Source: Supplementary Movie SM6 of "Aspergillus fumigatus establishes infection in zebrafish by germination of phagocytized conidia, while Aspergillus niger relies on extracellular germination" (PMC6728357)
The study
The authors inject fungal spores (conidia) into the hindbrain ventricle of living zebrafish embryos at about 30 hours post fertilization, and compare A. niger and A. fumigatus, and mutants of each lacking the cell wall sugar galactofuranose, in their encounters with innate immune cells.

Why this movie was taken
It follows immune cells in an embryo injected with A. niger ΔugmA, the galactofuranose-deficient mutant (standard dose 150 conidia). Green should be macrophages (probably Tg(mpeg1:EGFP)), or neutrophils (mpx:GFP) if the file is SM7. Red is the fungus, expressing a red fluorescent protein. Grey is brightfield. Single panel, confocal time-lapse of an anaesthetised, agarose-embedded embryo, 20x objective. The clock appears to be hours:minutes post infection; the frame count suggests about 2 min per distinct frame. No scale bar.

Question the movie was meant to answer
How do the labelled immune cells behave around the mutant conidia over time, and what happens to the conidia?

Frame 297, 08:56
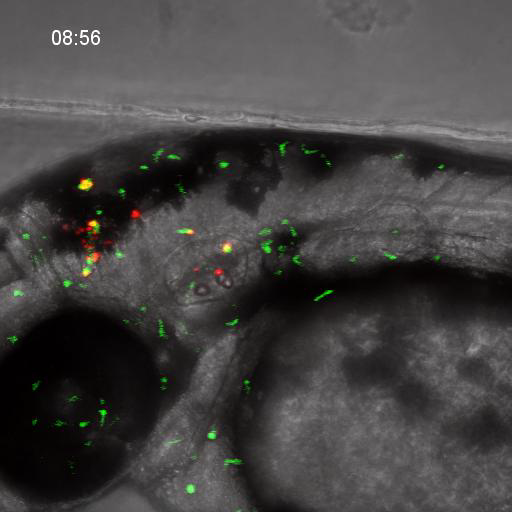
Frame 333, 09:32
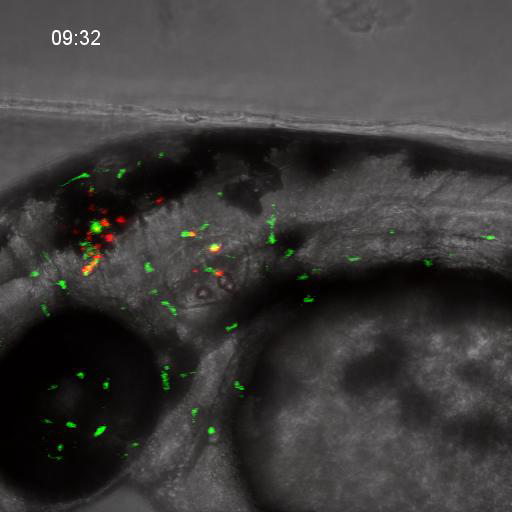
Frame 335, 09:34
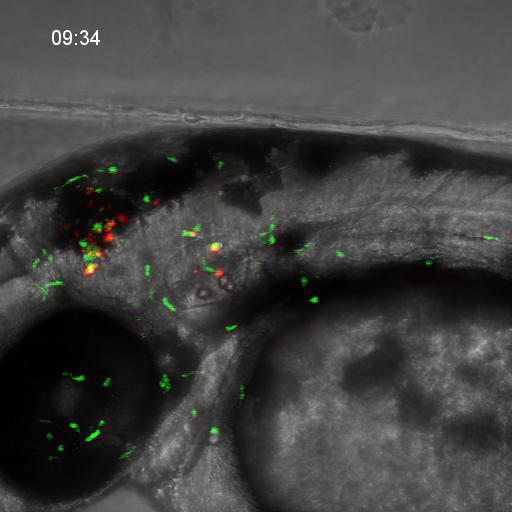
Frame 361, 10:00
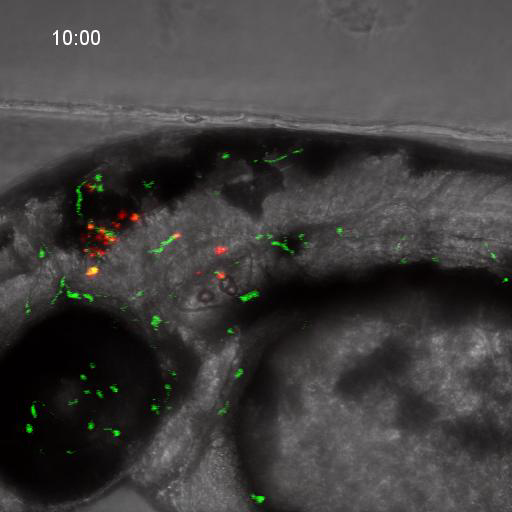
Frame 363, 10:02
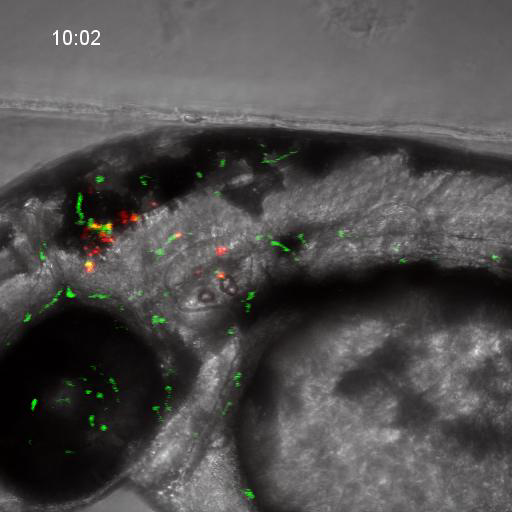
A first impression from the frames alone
A phagocyte that held its spores almost motionless for nearly six hours loses its GFP within two minutes, while the spores keep their RFP. Seen: GFP overlaps the upper otic spores from 04:00 to 09:44, is absent at 09:46, and does not return. The RFP stays in place at the same brightness, and no departing cell is seen within a few cell lengths. A second GFP cell lies close to this spot at about 09:24, some 20 minutes before the loss. Inference: abrupt lysis with leakage of cytosolic GFP fits best, after a long arrested state with cargo. Expulsion of the spores with fast escape in depth, or damage involving the visitor, remain possible. It is interesting because the fungus shows no hyphae, so a hypha piercing the cell is not an evident cause.

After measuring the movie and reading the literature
Spore-loaded macrophage goes dark in two minutes
In one living zebrafish embryo, one immune cell sitting on a clump of mould spores for at least 5 h 44 min lost all its green fluorescence between two frames 2 minutes apart while the spores stayed red and in place, which most likely means that the cell burst, although no fungal thread was seen and no death marker was used.

This report rests on one cell in one of six movies, and the tests that would prove its death (death dye, membrane marker, z-stack) cannot be run on the published file.

A clump of red A. niger spores lies in the upper otic vesicle, through which the authors inject. A green cell, probably a macrophage, overlaps it in all 173 decoded frames from 04:00 to 09:44. The pair is confined but wanders by about a cell width, so 'almost motionless' is too strong. That it is one and the same cell is inferred.

At 09:44 the cell is round and as bright as in any of its last 53 frames. At 09:46 its green is gone: 76 pixels become 0, and stay 0 for 7 h 44 min. The spores keep their brightness, place and spread. Whole-frame signals and neighbouring cells are unaffected.

Did it walk away? I tested all six abrupt green losses over retained spores in this movie. In five, new green appeared within 22 pixels in the next frame. Here there was none within 45. The test cannot see escape in depth. Two frames earlier the cell was lobed, then it rounded up. Rupture of the phagocyte is the best reading, about 80%. No leaked green halo was found; rapid dilution could hide it.

The cause is untested. A visitor lay close some minutes before but had moved off, and earlier contacts had no such effect. No hypha is visible, and the authors report no germination here. Yet their Figure 6 places germination of this mutant at about 6-12 h in embryos without phagocytes, so a germ tube too short to resolve remains possible; sustained growth does not.

The spores were not taken up again. This is not special: a second spore spot in the same vesicle, without such an event, was abandoned too.

The strict detector finds no second case in five other movies, some sampled more coarsely. Nothing follows about frequency, or about mutant against wild type.

The paper does not report the event in the text, the supplement text, Supplemental figure 1 or Figures 2, 4, 6 and 7; its only mention of a lysed macrophage is a guess for A. fumigatus. The nearest paper I opened saw haze suggesting neutrophil lysis around A. fumigatus, unproven. A likely closer one on macrophage death with spore transfer could not be opened. What is left as new is one cleanly timed case with A. niger: true as an observation, ordinary in kind.

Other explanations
1. Expulsion of spores with the live cell leaving: about 8%. For: nonlytic release of fungi is documented (abstracts). Against: 0 px of new green within 45 px; 5 of 5 comparison departures left a detectable cell.
2. Escape in depth: about 6%. For: only a 2D view is published, and the leaver test cannot see depth. Against: overlap in 173 of 173 frames, rounding rather than stretching before the loss, spores still in focus.
3. GFP quenched, bleached or cut off by display threshold in a live cell: about 3%. Against: no decline beforehand; the last frame is among its brightest.
4. Damage by the visiting cell: about 3% as a separate cause. For: a green cell lay just above the spot at 09:26-09:34, and the lobes at 09:40-09:42 could be renewed contact. Against: it had moved off by 09:36-09:38, and earlier green contacts with this spot caused no loss.
5. Dropped plane, channel or splice: under 1%.

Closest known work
Nearest opened: PMC6091969 (passages). Zebrafish with A. fumigatus; haze in a neutrophil channel suggested lysis, origin unproven. Same: loss of cytosolic marker as a hint of phagocyte lysis at spores. Differs: neutrophils, another species, no timed single cell. Left as new: one timed event on an A. niger mutant clump without visible hypha.
PMC6728357 (source, opened): lysis only guessed, for A. fumigatus.
PMC6746390 (opened, passages): spore shuttling between live cells; notes donor death in other transfers, and transferred EGFP that vanishes quickly, probably by acidification. Differs: transfer, not loss of the host with cargo left in place.
PMC6010348 (opened, passages): T. marneffei; extracellular fungus presumed due to host cell death.
PMC10943088 (opened, passages): lysed macrophages releasing P. aeruginosa, in culture.
PMC4757829 and PMC10863406 (opened, passages): no matching event returned.
PMC5114448 (Shah 2016): could not be opened; title concerns A. fumigatus transfer during macrophage death, perhaps the closest of all.
Abstract only: PMC10328535 (inflammasome-driven necrosis in zebrafish), PMC3272006, PMC3414738, PMC3430864.

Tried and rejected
Red-only track: false green dips, replaced. Leakage halo: none, which counts against or at least does not help lysis. Swelling before loss: not established; 88 px at 09:44 against 104 px for the lobed outline at 09:40. Repeats: none under the strict rule. Neglect of the released spores as a special effect: rejected, because the control spot was abandoned too. SM6 and SM7 as one file or embryo: rejected. Phase correlation for exact tissue motion: probably underestimates drift, so not relied on.

